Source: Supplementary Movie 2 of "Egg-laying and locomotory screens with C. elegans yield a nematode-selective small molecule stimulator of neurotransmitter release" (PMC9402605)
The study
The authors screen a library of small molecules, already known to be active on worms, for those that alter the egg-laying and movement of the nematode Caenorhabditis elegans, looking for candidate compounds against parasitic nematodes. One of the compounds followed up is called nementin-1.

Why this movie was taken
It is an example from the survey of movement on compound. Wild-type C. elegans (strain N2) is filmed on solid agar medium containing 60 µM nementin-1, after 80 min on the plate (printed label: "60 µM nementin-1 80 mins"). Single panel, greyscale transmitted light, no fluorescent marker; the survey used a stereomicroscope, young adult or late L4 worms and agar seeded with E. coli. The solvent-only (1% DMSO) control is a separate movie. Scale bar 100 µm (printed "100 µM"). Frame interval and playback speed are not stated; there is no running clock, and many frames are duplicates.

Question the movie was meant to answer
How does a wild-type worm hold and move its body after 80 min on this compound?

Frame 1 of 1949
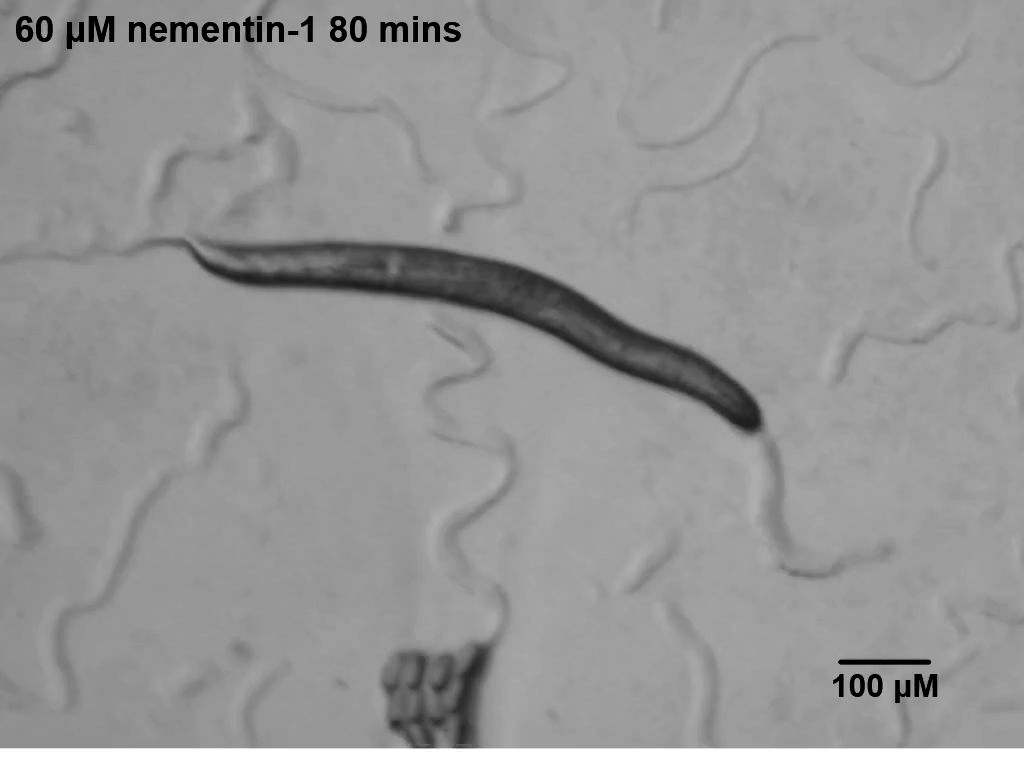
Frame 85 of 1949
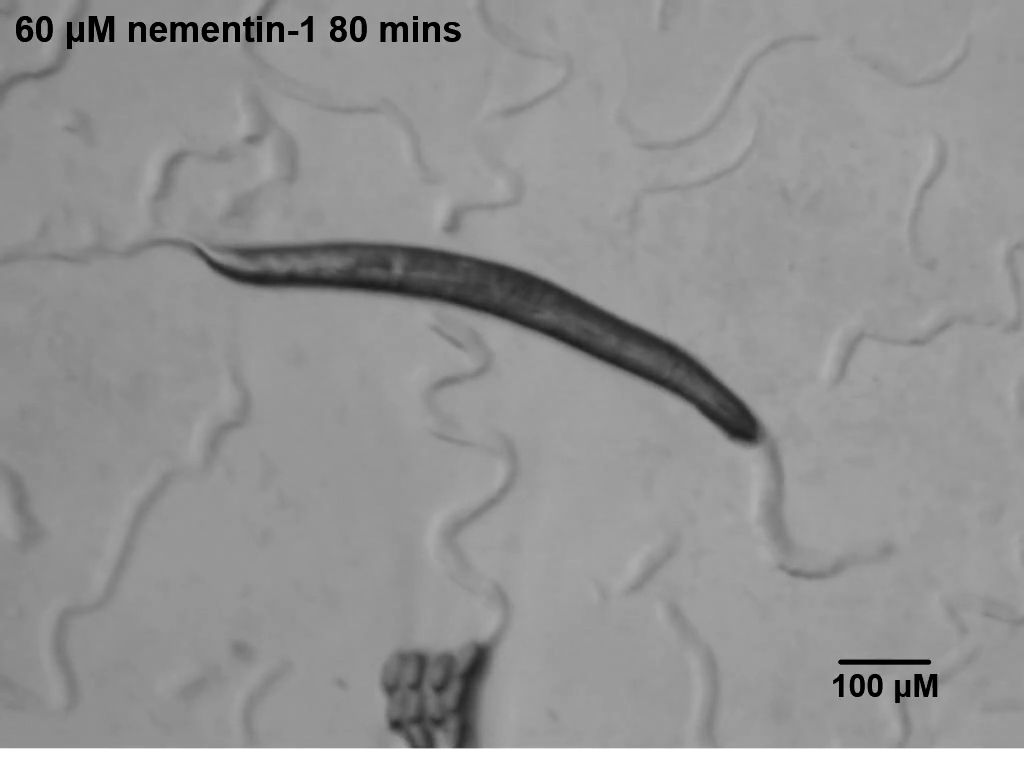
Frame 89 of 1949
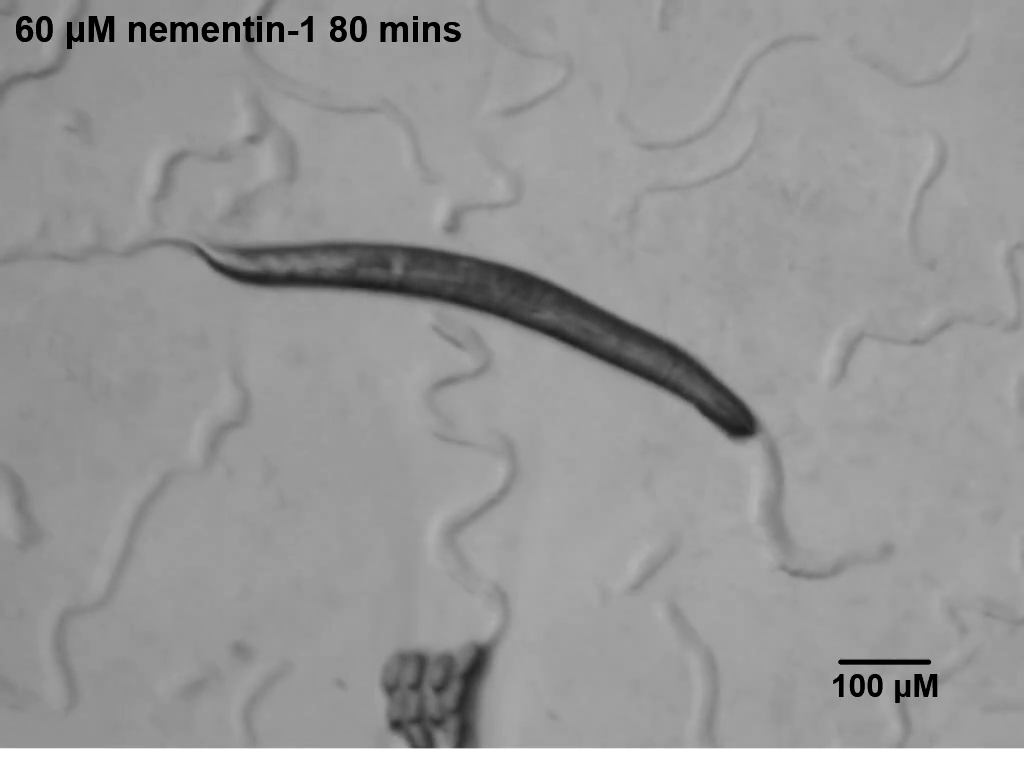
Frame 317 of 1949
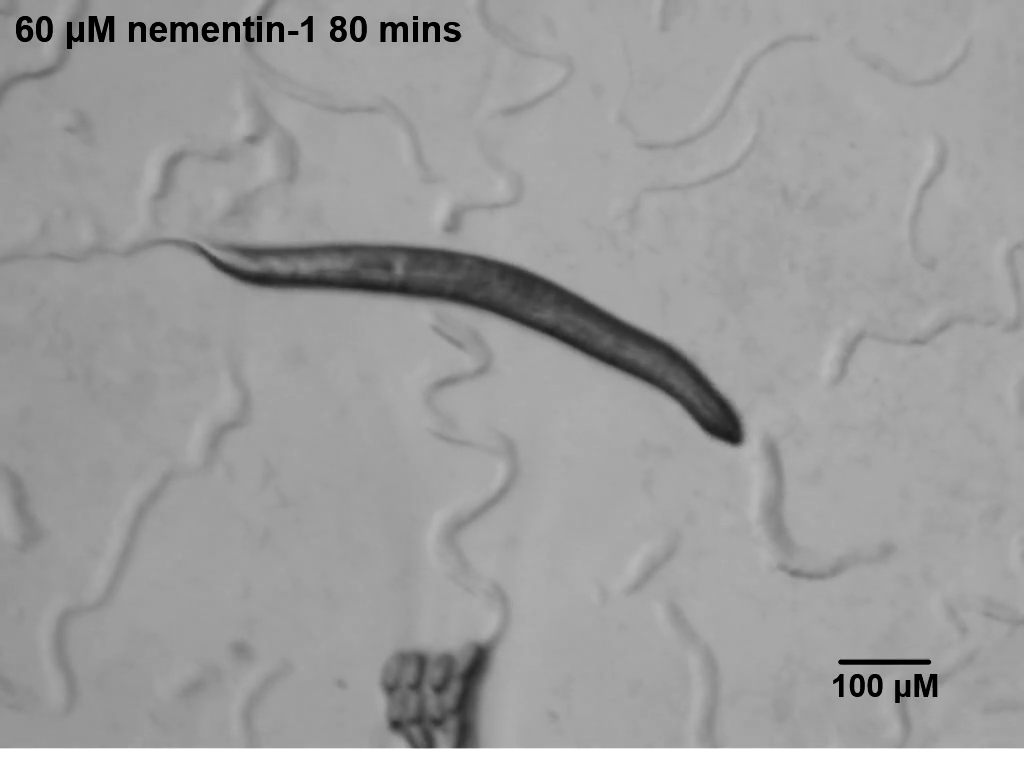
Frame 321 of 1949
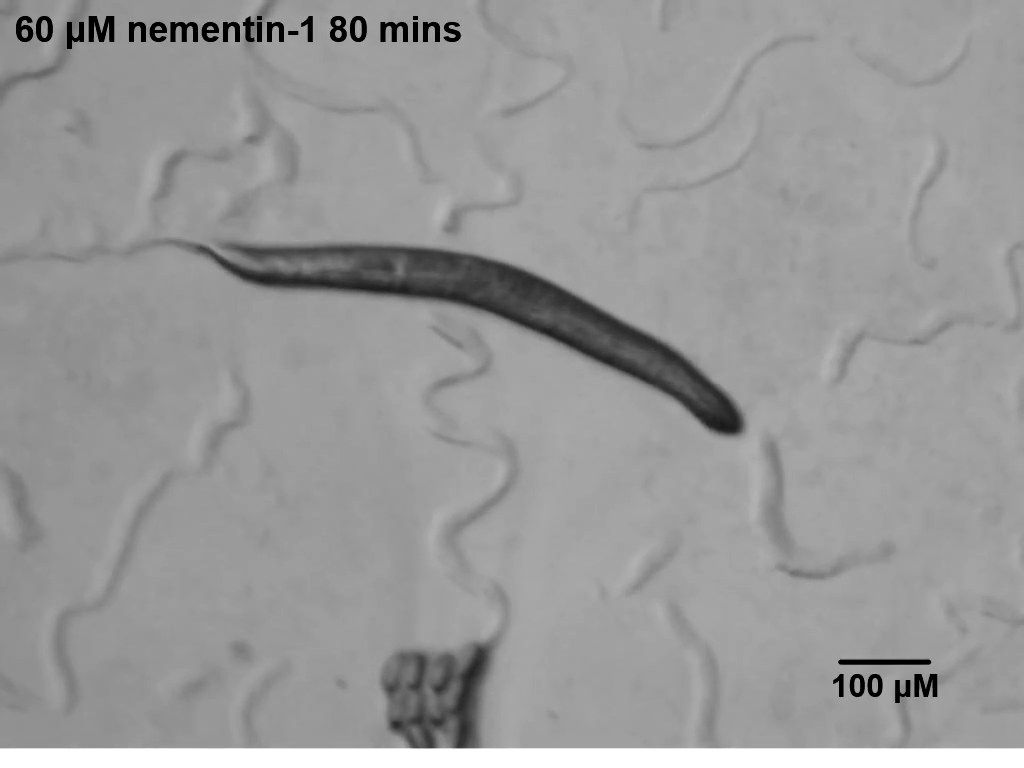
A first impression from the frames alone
The worm repeatedly lengthens and shortens along its own axis instead of passing a crawling wave. Seen in frames: by my earlier measurements, the landmark-to-nose distance ranges from about 410 to 464 µm, with about ten length changes. The largest cycle is in 321-569, with strong shortening by 865 and again in 1058-1113, and there is almost no net travel. Established: normal crawling alternates dorsal and ventral contraction and changes midline length little. Excess cholinergic drive relative to GABA causes shrinking (acr-2(gf), PMC2787625). Inference: tone on both sides rises and falls together, as a compound that raises or unbalances transmitter release would predict. The repeated relaxation and re-extension makes this different from a sustained spastic block such as a levamisole-type contracture.

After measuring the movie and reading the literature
Drugged worm lengthens and shortens like a concertina
In one worm filmed after 80 minutes on nementin-1, the trunk shortened and re-lengthened about ten times, by up to about 15%, while the worm hardly travelled; the paper already scores this compound as causing convulsions of the "shrinker" type.

A crawling worm contracts one side while relaxing the other, so a bend travels along a body of roughly constant length. The first reader saw one nementin-1 worm lengthen and shorten instead.

What could not be tested comes first. No stationary solvent worm was measurable, muscle was not imaged, and the clip has no clock. One test came out against simple shortening: width should grow as length falls, and in 3 of 3 segments it did not as predicted. Flattening or some out-of-plane movement therefore stays open.

The observation itself holds in this worm. The camera is steady. The outline is a poor ruler because the pale tail drops out, so I tracked internal texture. The distance between two landmarks ranges from 320 to 370 px, 14.7%, against 1.6 px jitter, with 10 minima. Five segments swing 14-21%. Trunk curvature is nearly static while head and tail bend, though a few bends creep backward; this measure was not run on the control.

The change is mostly shared along the trunk: 7 of 10 segment pairs correlate at 0.39 or more, 2 are near zero. Front and rear opposed each other clearly in 1 of 10 events. Common shortening of both sides exceeds bending in 2 of 4 segments, both mid-trunk; in the other 2 bending dominates.

Controls are thin. By one method and matched resolution, whole-length swing is 9.4% here and 6.5% in one DMSO crawler; a wact-46 worm, by a similar method, gives 4.1%. The other nementin-1 worm, 1 of 1, is compatible at 11-13%, but it is blurred and rolling.

The likely explanation is a shrinker-type convulsion, and the paper says so: Fig. 2 scores this compound as primarily convulsive with shrinker at 60 µM, and Fig. 3c plots about 70% of animals convulsing at 80 min. The nearest other paper opened describes spontaneous shrinking in acr-2(gf) worms; another finds front and back convulsing independently after the ventral cord is cut.

Mechanism is untested in this film. The paper's genetics support dense-core-vesicle release, while unc-13, unc-17 and acr-2(lf) fail to suppress convulsions, which weakens a simple excess of acetylcholine over GABA. Re-extension does rule out a sustained contracture here.

What is left as new is a length measurement in one worm and a weak hint of regional staggering. Interest is low.

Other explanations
1. Projection (part of the body lifting, or flattening and roll): about 15% as main cause. FOR: width fails to grow in 3 of 3 segments; the authors point out circumferential rotation for this compound in Movie 4. AGAINST: 14% loss needs about 30 degrees of tilt, which should blur the mid-trunk, yet the landmark match stays at a median 0.98; roll alone does not shorten the axis. Likely contributes at nose and tail. Decisive test (focus stack or side view) not possible.
2. Ordinary length change in any worm: about 7%. FOR: DMSO crawler 6.5%. AGAINST: 9.4% here by the same method, and 15-21% locally, but local segments were not measured in the control.
3. Segmentation artefact: under 3%. The pale tail does drop out of the mask, but internal landmarks show the same changes.
4. Defecation motor program: under 3%. FOR: in one event (320-450) the rear segment shortens first. AGAINST: ten irregular cycles, too frequent for a ~45 s rhythm if playback is near real time (inference).
5. Sustained spastic contracture: excluded by 10 re-extensions.

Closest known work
- PMC9402605 (source, opened): same compound, same movie, same phenotype name; I found no kinematics.
- PMC2787625 (opened), nearest other paper: acr-2(gf) worms shrink spontaneously ('convulsion'). Same kind of behaviour; a mutant, not a compound, and nementin convulsions persist in acr-2(lf).
- PMC7930185 (opened): intact acr-2(gf) worms show mainly whole-body and a few anterior convulsions; cutting the ventral cord gives independent anterior and posterior ones.
- PMC3642046 (abstract only): neuropeptides modulate acr-2(gf) convulsions.
- PMC3930498, PMC2762039 (abstracts only): sup-10/sup-9 and unc-93 'rubberband' phenotypes.
Left as new: only a length measurement in one worm and a hint of regional staggering.

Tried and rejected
- Total mask length: rejected, the pale tail drops out.
- First Movie 4 landmarks lay off the worm; redone on granules.
- Movie 6 DMSO length: 18 of 70 frames, nonsense range; not used.
- Travelling length wave: -4 frames behind the landmark (r 0.73), weak or inconsistent forward (r 0.32-0.48 at the limits of noise); no peristalsis claimed.
- Constant-volume width check: 3 of 3 segments against.
- My earlier wording that the front segment is uncorrelated with all posterior ones was too wide: it correlates 0.43 with the segment behind the landmark.

